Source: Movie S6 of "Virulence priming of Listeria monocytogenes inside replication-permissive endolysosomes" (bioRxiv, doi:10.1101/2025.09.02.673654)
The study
The authors infect human epithelial cell lines with Listeria and follow where the bacteria live, in the cytosol or in membrane-bound compartments, and which bacterial and host factors matter.

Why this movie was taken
It is one of a set testing different cell lines beyond the two colon lines studied earlier. T84 colon cancer cells were infected with wild-type Listeria expressing mCherry (orange, marks the bacteria) at about 20 bacteria per cell. Actin is magenta (live far-red actin dye). Gentamicin is in the medium from 1 h after infection. Single panel; spinning disk confocal, maximum projection of z-planes 0.7 µm apart. The printed clock gives time after infection, 03h01m to 06h31m, 31 frames, about 7 min apart. Scale bar 10 µm. No vacuole membrane marker is shown.

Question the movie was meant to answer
What happens over time to the number, grouping and position of bacteria in these cells?

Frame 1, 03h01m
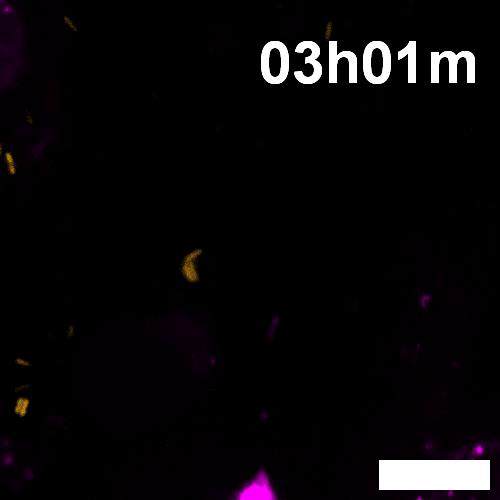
T84 cells are colon epithelial cells, and Listeria normally enters such cells by using surface proteins to trigger its own uptake into a vacuole. In other cells, listeriolysin O and phospholipases usually open that vacuole. ActA then recruits host Arp2/3, and the resulting actin clouds and comet tails push bacteria through the cytosol and into neighbours. Bacteria that stay enclosed cannot spread this way, and if they divide, the daughters should remain packed together. The movie tests which pattern T84 cells support; gentamicin kills accessible extracellular bacteria, so growth seen from here on should be mostly intracellular.

At three hours the infection is sparse. The mCherry signal shows mostly isolated rods about 1–2 µm long, plus a tight side-by-side group and a curved cluster about 3 µm long, which probably holds a few bacteria. These groups could be daughters of early divisions or bacteria taken up together. No bacterium has a clear actin coat or tail, although weak actin labelling could hide a thin one. The host actin is mostly faint, with scattered puncta and one intense patch, so cell borders cannot be traced. Without a vacuole marker, neither clustering nor missing actin proves enclosure, and some dim rods may be dead or extracellular.

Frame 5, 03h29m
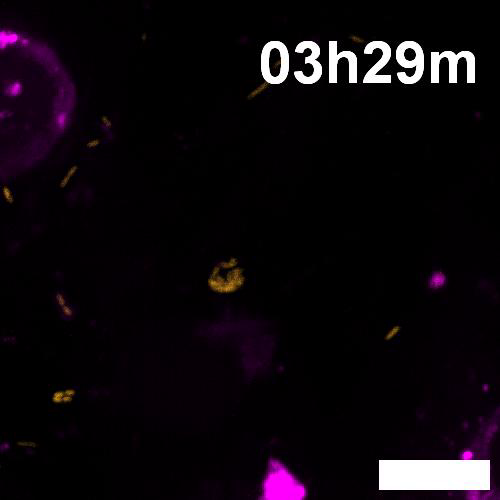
The bacteria are following two patterns: some stay together in compact groups, while single rods change neighbours and positions between frames. The central group widens step by step from a crescent to a V, a filled wedge and a rounded packet, then opens into a ring about 3 µm across. Its area and its mCherry signal both roughly double in 28 minutes, while the four-rod group rotates without clearly gaining members or signal. Growth probably contributes, but intracellular Listeria took about 95–100 minutes to double in imaged LoVo colon cells (PMC7580998), so rearrangement, tilting or better focus must explain much of the gain. Rods curving around a hollow centre would fit bacteria lining a vacuole; a loose cytosolic microcolony remains possible.

Part of the displacement is shared by the actin patch, so it is not bacterial motility. One constricted, probably dividing, rod now overlaps faint actin, the first hint of ActA-driven recruitment to a cytosolic bacterium, though no tail is visible. A rounded cell with a weak cortical actin rim and a few bright actin foci has moved further into view, with rods along its edge.

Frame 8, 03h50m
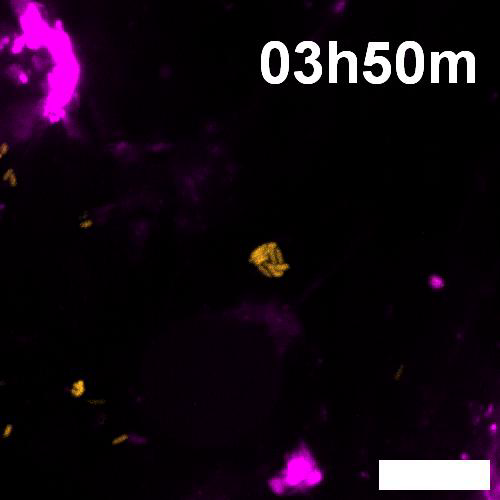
The central bacteria keep growing as one packet instead of dispersing. Their ring draws into two lobes, then fills in, and now holds short rods packed side by side in about 3.5 µm. The outline grows by only about a tenth while the packet's mCherry nearly doubles, so added bacteria must be partly hidden by overlap; the four-rod group brightens by about a third over the same time, so better focus explains some of the rise. Bacteria multiplying inside a vacuole would fill its hollow in this way, and tight cohesion without an actin coat also fits enclosure, although a microcolony not yet using ActA could look similar. The packet shifts along with the faint host actin beside it, so the cell probably carries it. The four-rod group also stays compact.

Single rods behave differently. One long rod near the rounded cell appears as two end-to-end rods seven minutes later, probably division, and rod positions there keep changing. Another rod now has a short actin streak at one pole, a candidate comet tail, though chance overlap is possible.

The rounded cell's cortical actin thickens into an intense crescent with a transient thin strand, suggesting contraction or retraction; its link to infection is unknown.

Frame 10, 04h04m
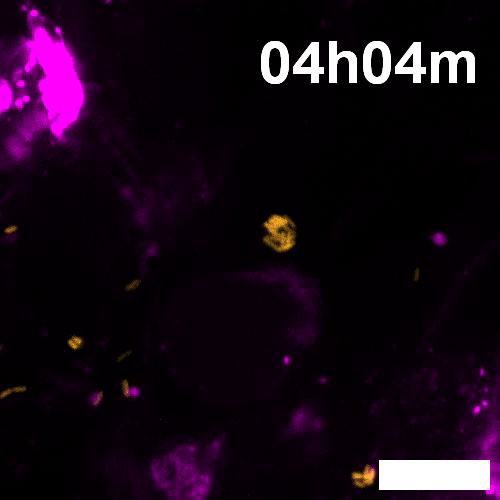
Bacteria are splitting further between cohesive packets and scattered, actin-associated rods. The central packet has rounded from an angular wedge into a nearly circular body about 3–3.5 µm across, with curved rods around a small gap. Its outline has not clearly enlarged, so this is mostly repacking; rounding fits a bounding membrane but does not prove one. The four-rod group also rounds up without shedding members. Most of the movement is shared with host actin, and this drift probably brought a new packet into view at the field edge, so it is not local growth.

The candidate tail now looks more credible: actin stays beside that rod in three successive frames while it reorients, and a second rod also carries actin. Neither clearly outruns its surroundings, so ActA-driven recruitment in the cytosol is likely, but propulsion is not shown.

The rounded cell moves several micrometres relative to the infected cells, its actin crescent now filled in, while an intense actin patch elsewhere fades, through disassembly or movement out of the imaged depth.

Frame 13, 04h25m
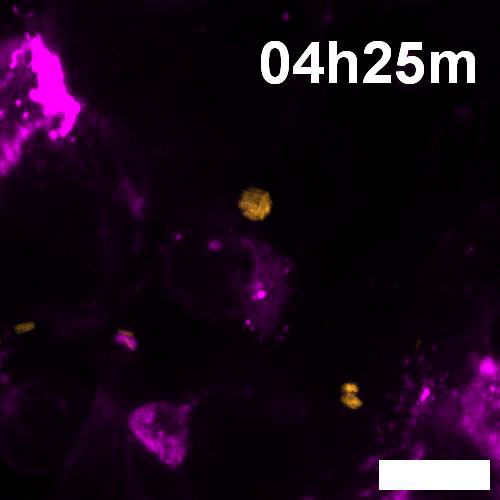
The central bacteria still form one compact, nearly circular packet. Rods first align in parallel, then single rods can no longer be made out. Its diameter goes from about 3.4 to 3.0 µm and no actin coat appears, which fits bacteria confined by a vacuole, though cohesion in the cytosol could look similar. The packet's mCherry falls by about a third after 04h11m while the other packet's stays level, so part of it has probably left the imaged depth and the closed gap may be blur; no growth can be read from this step. The packet that drifted in from the field edge loosens into two touching lobes without gaining mCherry or releasing rods, so this is rearrangement.

The two actin-carrying rods converge until only one actin-flanked body is distinguishable. Actin persists through their changing positions, strengthening the case for ActA-driven recruitment. Another faint rod travels several micrometres against the general drift without a visible tail; this is slow for comet-driven motility elsewhere, so passive transport is possible.

The four-rod group shrinks, dims and vanishes, as do several faint rods. Host actin also changes in sharpness, so bacteria leaving the imaged depth is at least as likely as killing or dispersal.

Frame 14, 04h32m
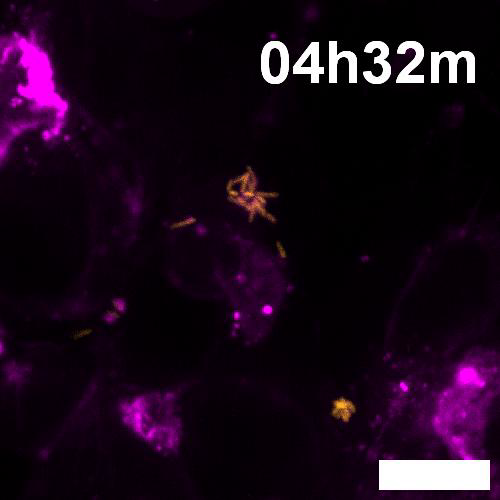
The central bacteria abruptly lose their confinement, most likely because their vacuole ruptures and releases them into the cytosol. Within seven minutes the smooth 3 µm packet becomes a splayed tangle about 5.5 µm across, with individual rods pointing outward. Roughly ten or more are now distinguishable, so stacking had indeed hidden bacteria. The total mCherry is unchanged while the group's outline doubles in area, so the same bacteria have spread out rather than multiplied. Actin signal on the rods doubles from the background level seen in the packet, as expected if ActA has gained access to host Arp2/3. What broke the vacuole is not shown: listeriolysin O and phospholipases open entry vacuoles, but in LoVo cells listeriolysin O level had only a minor effect on how long such replication vacuoles lasted (PMC7580998). Sudden actin-driven dispersal of a cytosolic microcolony remains possible without a membrane marker.

Two single rods now lie about 6 µm away. They may be escapees, though no tails or tracks link them to the packet.

The other packet does the opposite: its two lobes merge into a compact, actin-free rosette, so release is not synchronous across the field.

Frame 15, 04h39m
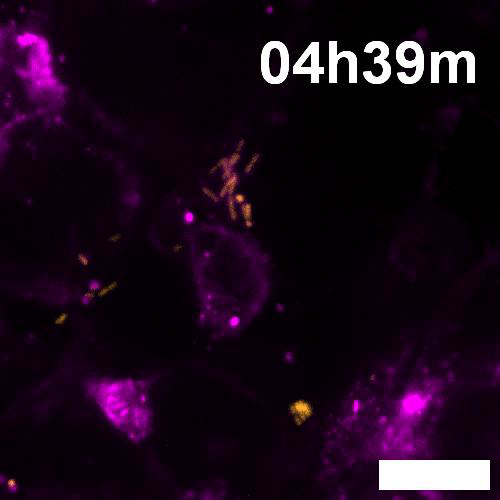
The freed bacteria are now separating, which supports their having reached the cytosol. Within seven minutes, the tangle becomes a loose group spread over about 8 µm, with roughly ten mostly distinct rods and gaps between many of them. Growth cannot produce this spacing so quickly. Weak actin signal still overlaps several rods, especially on the side away from the rounded, actin-outlined body beside them, but it has risen only slightly since the packet opened and forms neither coats nor tails. ActA-driven polymerization may have begun, yet release from crowding or transport within the cytoplasm could equally have moved the rods apart.

The two possible escapees are no longer at their earlier positions, even allowing for drift. Several additional rods appear around the actin-flanked body on the other side of that rounded body. They could be dispersing bacteria, but they cannot be tracked from the group, and host actin outlines have changed too, so rods entering the imaged depth is equally possible.

The other packet remains about 2 µm wide and actin-free, moving broadly with its host surroundings, as expected for bacteria still enclosed.

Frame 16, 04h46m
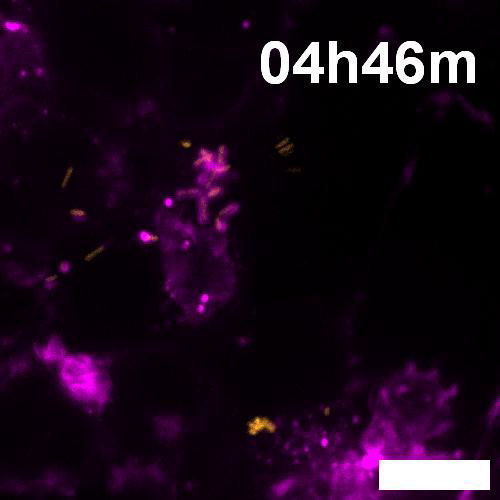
The freed bacteria are now recruiting host actin onto their surfaces, the strongest evidence so far that they are in the cytosol. Actin labelling, only a weak overlap seven minutes ago, roughly doubles and now forms sleeves that follow individual rods. A focus change alone would hardly produce such rod-shaped coats. ActA activating Arp2/3 is the probable cause; elsewhere such clouds precede polarized comet tails, and no tail is clear here. The coats appear 14–21 minutes after the last frame with an intact packet. The group still spans about 8 µm although its actin has risen sharply, so the main separation came before the coats.

Two or three parallel rods appear several micrometres away without actin, as does a single rod beside the group. Lacking coats, they are probably from another source or depth rather than recent escapees. Across the rounded body beside the group, one rod touches an intense actin spot at one pole, possibly by chance overlap.

The other packet loosens into an irregular arch about 2.7 µm wide but stays cohesive and actin-free, with its mCherry unchanged, consistent with continued enclosure.

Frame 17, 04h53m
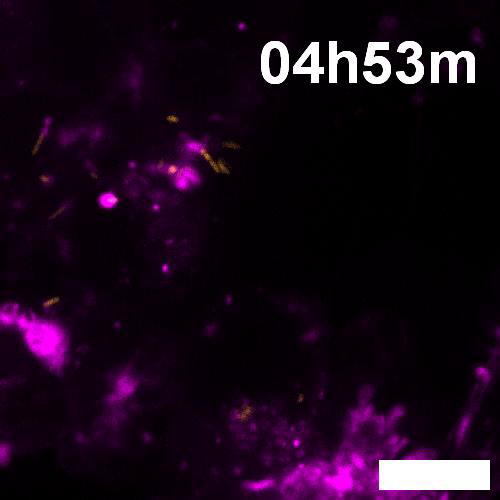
The freed bacteria can no longer be followed: the roughly ten sleeved rods are gone within seven minutes, and in their place lie two dense actin clumps with a few mostly bare rods beside them. One long rod points outward with its inner end against a clump. Actin assembling at one pole would give this arrangement, but a bare rod beside shed or unrelated host actin would look the same, so dispersal and polarization are not shown. Across the former site of the rounded body, a rod that had no actin seven minutes ago now has a streak of about 1.5 µm at one end, the best candidate comet tail so far, although its displacement largely matches the shared host drift of 4–5 µm. The actin spot touching another rod has enlarged and nearly engulfs it.

The rounded body's outline has also faded, so some rods probably left the imaged depth, and the clumps could be host actin.

The other packet loses about nine tenths of its mCherry and shrinks to about 1.6 µm, with faint actin around it. Nearby rods do not increase in number, so focal loss is likelier than release.

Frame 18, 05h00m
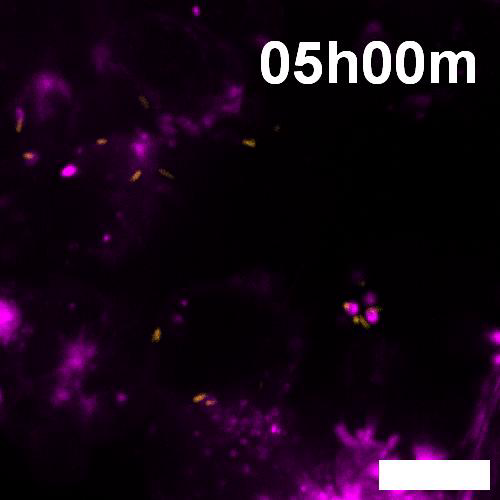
The fate of the freed bacteria remains unknown. Around their former site, about six mostly single rods now lie across roughly 16 µm, but they carry little or no actin, unlike the sleeved rods of fourteen minutes earlier. They could be freed bacteria that lost their coats, yet rods from another depth fit at least as well, so further scattering is not shown. One actin clump remains, moving with the host, and the rods near it are bare, so it may be shed or host actin.

To one side of that site, the candidate comet tail persists: one rod still has actin at a single pole, as ActA-driven assembly would produce. A nearby rod with adjacent actin shifts by a similar amount, so independent propulsion is still unproven. The intense actin spot no longer shows its rod.

A new group of about four or five rods surrounds rounded actin bodies in a previously empty area. Such rapid appearance rules out growth; entry into the imaged depth, perhaps with a cell fragment, is likelier than escapees travelling together.

At the other packet's drift-adjusted position, only two adjacent rods remain visible, so release, focal loss or both are possible.

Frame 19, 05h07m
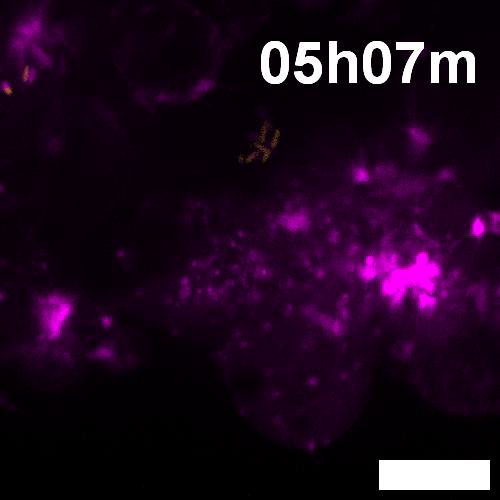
The bacteria with actin persist, while most of the bare single rods disappear from view too abruptly for killing or spread to be the simplest explanation. Host structures move unequally and change sharpness, so much of this turnover probably reflects a different depth and position being imaged. Two rods still have actin against them, near what seems to be the same actin patch. Their relative positions have changed, which fits ActA-driven recruitment in the cytosol, but no long tail shows them propelling themselves.

About five or six dim rods now form an open, crossed group almost 4 µm across, with at most faint actin overlap. They could be a loosened packet or cytosolic bacteria with little actin; their origin cannot be traced, and growth could not build this group in seven minutes.

A host cell with many actin puncta and an intense, lobed actin mass occupies the area where rods surrounded actin bodies. No rods are visible within it, so this is probably host cortical or apical actin rather than bacterial clouds.

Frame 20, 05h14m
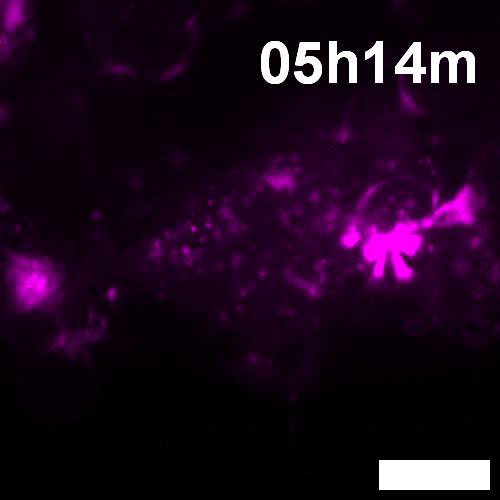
No bacteria are visible in this frame, most likely because the infected parts of the cells have left the imaged depth rather than because the infection has cleared. The open group of five or six rods vanishes in one seven-minute step. The shared host drift of about 4 µm should have kept it in view, and simultaneous killing of all its members is unlikely. Of the two actin-associated rods, drift probably carried one out of the field. The other should lie near the edge, where actin remains but no mCherry is detectable. This gap therefore says nothing about bacterial number or spread.

The host cells support a depth change: their lower rounded margins fade while the intense actin mass sharpens into several lobes and two prongs about 2 µm long. A thin actin arc roughly 7 µm across appears above it, and a wedge of actin beside it. These are probably cortical or junctional actin, or apical folds of T84 cells, though some active remodelling is possible. With no rods there, nothing links them to ActA.

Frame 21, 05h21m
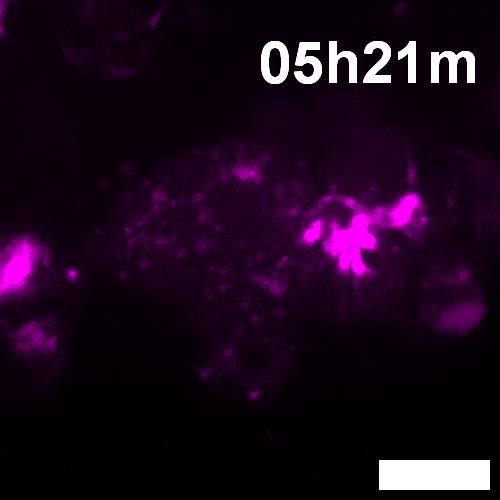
The infected region remains out of view, so a second frame without mCherry still says nothing about bacterial survival. Actin puncta along the lower cell margin sharpen again without any rods returning, which weakens the 05h14m reliance on depth alone. Lateral drift of another 3–4 µm, or a lapse in mCherry detection, may contribute.

The host actin structures draw together beyond this shared drift. The wedge closes about 1 µm on the lobed mass and rounds into a compact body, the two prongs converge, and the arc flattens and narrows from about 7 to 5 µm. Myosin-driven contraction of cortical or apical actin could do this, but so could a different slice through a domed surface. With no rods there, ActA remains an unlikely source.

A smooth, diffusely labelled body about 4–5 µm wide appears near the lower cell border. Drift and refocusing could reveal it, and it could be a bleb or a rounded cell fragment; its link to infection is unknown.

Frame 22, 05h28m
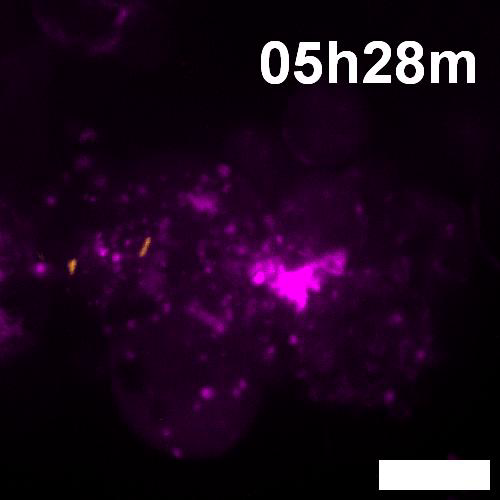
The bacteria have not been cleared: two mCherry rods are visible again, about 7 µm apart, beside actin puncta of a host cell. Even allowing for the 5–6 µm host drift, their positions were already in the field seven minutes ago, so they probably returned to the imaged depth rather than drifting in. Neither has a clear actin coat or tail. They could be cytosolic with little ActA activity, singly enclosed or on the surface, and cannot be matched to the earlier freed bacteria. Two rods say nothing about total number.

The host cells fit a refocus, with rounded lower margins and many puncta reappearing, so the 05h21m note discounted depth too much. The smooth body is no longer distinct and was perhaps a slice through a cell margin rather than a bleb.

The intense actin structure narrows from about 8.5 to 7 µm, its prongs merge and the arc disappears. Cortical or apical contraction remains possible, but the depth change alone could produce this.

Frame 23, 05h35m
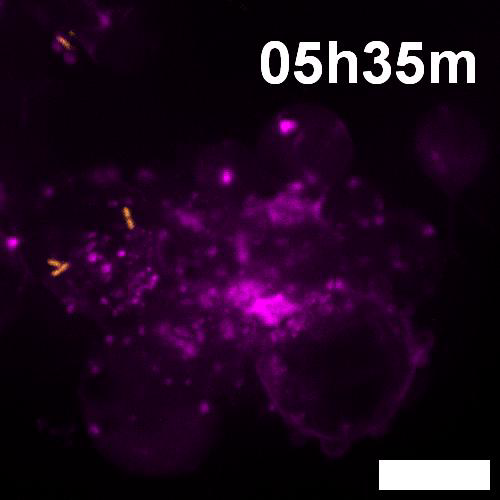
One of the returned bacteria changes position against the actin puncta beside it, but independent movement is uncertain. The nearest puncta drift about 1.2 µm one way, while this rod turns and shifts about 3 µm largely the opposite way; yet a bright actin focus on the cell's other side appears to move much as the rod does, so parts of the host are shifting unequally. No actin coat or tail accompanies the rod, so ActA-driven motility is unsupported; passive transport, loose surface attachment or replacement by another rod are possible. A notch near its middle suggests a forming septum.

The other rod, already thick and notched, resolves into two rods joined at one end in a V. These could be daughters hinging apart after division or two overlapping bacteria tilting into view; growth alone is too slow. A third rod appears in the upper cell, flanked by actin puncta, probably through refocusing.

The host cells also suggest a new depth: one lower cell now shows a cortical actin ring about 13–14 µm across with small bleb-like protrusions, while the intense actin mass becomes smaller and more diffuse. The blebs could mark cortical contraction or injury, but nothing ties them to infection.

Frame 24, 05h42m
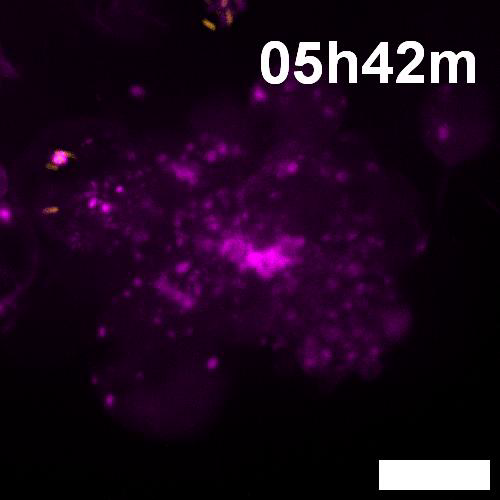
The bacteria remain in two states, with and without adjacent actin, but their changing positions do not yet show spread. Host puncta near them shift together by about 5 µm. After allowing for this, a single short rod remains where the V-shaped pair lay, so the pair has either overlapped or partly left the imaged depth; division is not supported further. The notched rod is absent from its expected position.

About 5–6 µm away, an intense actin body about 1.5 µm wide now contains mCherry, brighter inside it than in the two dim rods that flank it. Equally intense host actin elsewhere carries no mCherry, so at least one bacterium probably lies within or directly over the actin, as expected for ActA-driven recruitment on a cytosolic bacterium. A fainter actin spot without mCherry lay near this place seven minutes ago, so bacteria stacked over a host patch remains possible. The notched rod could have travelled there, but without intermediate positions or a tail, refocusing is as likely. At least three rods with local actin also appear near the upper edge, where drift alone would not have brought them.

The lower cell's cortical ring gives way to a field of surface puncta, as expected from a tangential slice through its cortex. The central actin mass widens slightly again, which weakens the earlier case for contraction.

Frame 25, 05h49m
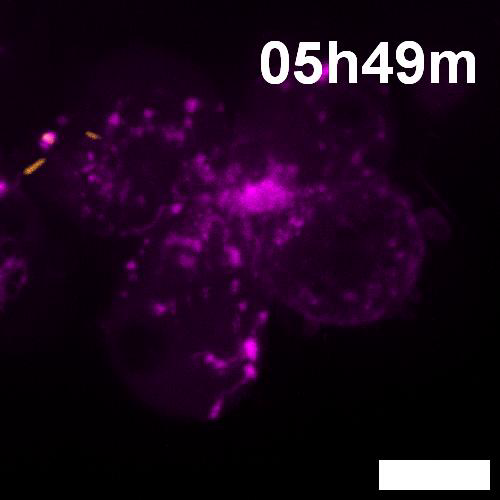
The mCherry inside the actin body persists, so one bacterium probably remains surrounded by actin, while the two flanking rods are no longer distinct. Staying bright in both signals over two frames is as expected for ActA recruiting Arp2/3 on a cytosolic bacterium, although the projection could stack a rod over host actin. A longer rod of about 2.5 µm lies nearby without actin. It may be the short rod lying flatter, or the V-shaped pair aligned end to end. Another dim, bare rod is 4 µm away. Unequal host drift of 2–5 µm prevents tracking, and probably carried the upper-edge rods out of view.

The host cells come back into a section through their bodies, with one cortical outline restored. The compact actin mass sits where several cells meet, so it is probably shared apical or junctional actin, a better reading than contraction of one cell. A beaded actin strand along the lower cell's margin carries no mCherry, so it is probably a cortical ridge rather than comet tails.

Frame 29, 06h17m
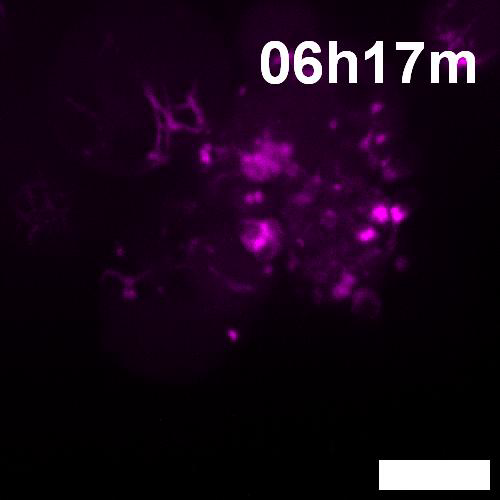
Almost all bacteria have left view again, so this interval says nothing about their growth, spread or death. The actin-overlapping rod and both bare rods vanish within the first seven minutes, although the host drift of roughly 3 µm should have kept them in the field; only one barely detectable speck of mCherry appears, away from the cells, at 05h56m. Loss from the imaged depth is likelier than simultaneous killing.

The host cells show branched actin strands without any mCherry. The network outlining the upper cell is most extensive at 06h03m, then shrinks to a few joined struts, while the lower cell's beaded strand branches and then largely disappears. Similar meshwork in another cell suggests cortical folds or ridges rather than comet tails. The central actin mass persists where cells meet, supporting shared apical or junctional actin.

The right-hand cell now has fewer, larger actin foci, a hollow actin-rimmed body at its margin and another, about 3 µm wide, at its border with the lower cell. These could be blebs or membrane folds, or new optical sections; without mCherry, nothing identifies them as bacterial vacuoles.

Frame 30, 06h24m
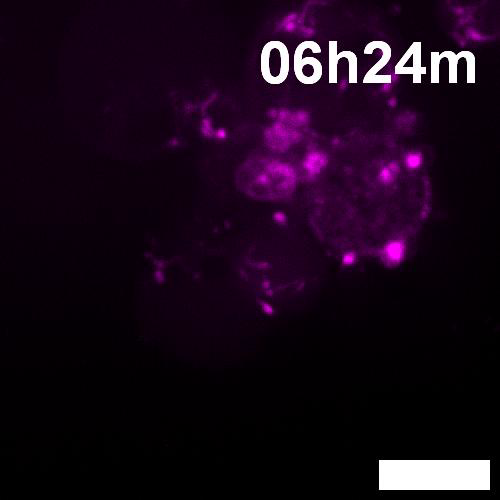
The host cells keep rearranging their cortical actin, but the infected region stays out of view, so another frame without mCherry says nothing new about bacterial number, grouping or survival.

The right-hand cell now shows a thin, nearly circular cortical outline about 11 µm across, and most of its scattered small puncta give way to a few intense foci, several of them at the margin. It also shifts about 5 µm, against 3–4 µm for its neighbours. This could be the cell rounding and loosening from them, but a section nearer its equator would also reveal the outline.

The hollow body at its border with the lower cell appears to move with it, enlarging from about 3 to 5 µm and gaining internal actin. Growth of a bleb or membrane fold would fit, as would a wider slice. With no mCherry inside, it is not evidence of a bacterial vacuole. The upper cell's actin struts shrink further to short remnants, probably cortical ridges leaving focus or disassembling.

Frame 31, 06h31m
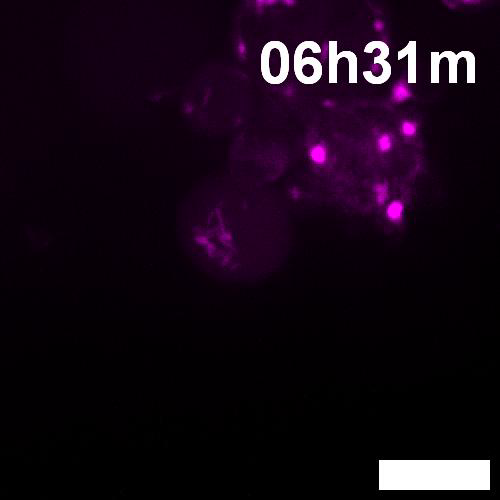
The movie ends with the infected region still out of view, so it gives no final bacterial count. Its main evidence remains the packet that opened at 04h32m and whose rods then gained actin coats. The later loss of mCherry cannot be read as clearance.

The host actin again looks like a new section through domed cells. The central actin mass nearly vanishes in seven minutes, and the hollow body fades to a faint rounded outline without its internal actin. The right-hand cell loses its circular outline while staying among its neighbours, so the 06h24m suggestions of cell rounding and bleb growth now look weaker. Several of its intense foci persist, moving together by about 3–4 µm, so they are probably stable cortical or vesicle-associated actin.

The lower cell now appears as a smooth disc about 10 µm across with a branched actin network 4–5 µm long. With no mCherry in it, this is probably cortical folds rather than comet tails.

